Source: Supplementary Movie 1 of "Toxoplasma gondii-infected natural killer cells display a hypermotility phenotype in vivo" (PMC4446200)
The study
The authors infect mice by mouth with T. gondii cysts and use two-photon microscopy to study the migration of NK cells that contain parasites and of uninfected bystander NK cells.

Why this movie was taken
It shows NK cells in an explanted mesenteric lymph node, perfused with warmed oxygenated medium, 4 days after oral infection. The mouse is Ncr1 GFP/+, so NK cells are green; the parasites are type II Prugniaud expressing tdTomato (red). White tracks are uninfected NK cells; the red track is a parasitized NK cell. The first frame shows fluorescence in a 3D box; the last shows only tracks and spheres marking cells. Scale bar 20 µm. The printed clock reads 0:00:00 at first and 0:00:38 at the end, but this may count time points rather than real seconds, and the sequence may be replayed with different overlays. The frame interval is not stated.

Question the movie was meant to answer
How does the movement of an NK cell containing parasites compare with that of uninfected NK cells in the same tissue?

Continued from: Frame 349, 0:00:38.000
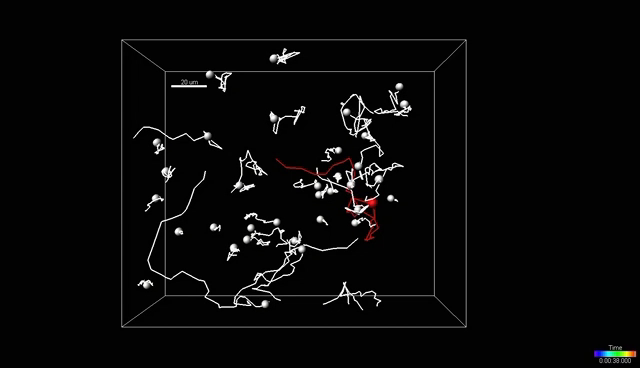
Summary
NK cells, marked by GFP from the Ncr1 locus, patrol a lymph node draining the infected gut. They probably crawl by actin-driven protrusion and rear contraction. One NK cell carries a tdTomato-positive body that fits *Toxoplasma* in a vacuole. The clock counts time points.

From 0 to 7 this cell runs fairly directly into and around the central cluster, about 7 µm per time point. It nearly stalls and turns sharply around 8–11, then bends repeatedly and moves away until about 23. It pauses at 23–27 while its surface keeps changing, reverses by 30, and works around a nearly stationary NK cell until 38. Its path totals roughly 175 µm, for about 61 µm net, most of that gained by 15. The motor probably kept working while the front repolarized among neighbours or local cues.

Uninfected cells range from near-stationary reshaping to a run well over 100 µm along the edge.

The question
The movie answers partly. The parasitized NK cell is more motile than nearly all tracked uninfected neighbours: its median step is about 4.4 µm per time point, against about 1.2 µm for 33 well-tracked bystanders, and the complete tracks at 38 show its long path. Carrying parasites therefore does not stop migration, and the pattern fits heightened motility. However, one uninfected edge cell is faster (nearly 6 µm) and others match it over single intervals, so such speed needs no parasite. Its late movement (23–38) is mostly turning; the tracked frames at 11 and 30 show this change from progress to local excursion. One carrier cannot show that infection causes the difference, because an already active cell may be likelier to become infected. Other work describes invaded NK cells as hypermotile, perhaps through impaired integrin–ligand interactions (PMC5901034), but no integrin is imaged here. Perspective, projection and the unstated interval prevent true speeds. Many infected cells, tracked in three dimensions, are needed.

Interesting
1. GFP usually lies ahead of the tdTomato-positive body before it moves: on the forward side in 23 of 27 steps of 3 µm or more, most clearly at 8–9 and 17–19. One lopsidedness (25–28) failed to predict the lasting heading, and at 33 the body lay about 8 µm behind a GFP lobe that the authors' track follows. The vacuole may be rear-lying cargo pulled after a new front. Moderately sure, since neighbours' GFP intrudes; an F-actin reporter with higher-resolution imaging of infected NK cells could test it.

2. Dimmer NK cells tend to travel further per time point than bright ones (about 1.7 against 0.8 µm median step in the dimmer and brighter halves). This could reflect lower Ncr1 expression, a different maturation state or another innate lymphoid cell; depth could also cause dimness. Low confidence in the cause. Depth-corrected tracking, with subset markers such as CD11b, CD27 and CD49a, would help.

3. Two uninfected NK cells flank and press near a tdTomato signal (about 22–25), then separate by 30. This may be brief inspection of an infected cell, and a possible chance to acquire parasites, but it could be chance overlap. Low confidence. Labelling host cells and imaging calcium, death and parasite transfer, with perforin-deficient controls, could distinguish these.

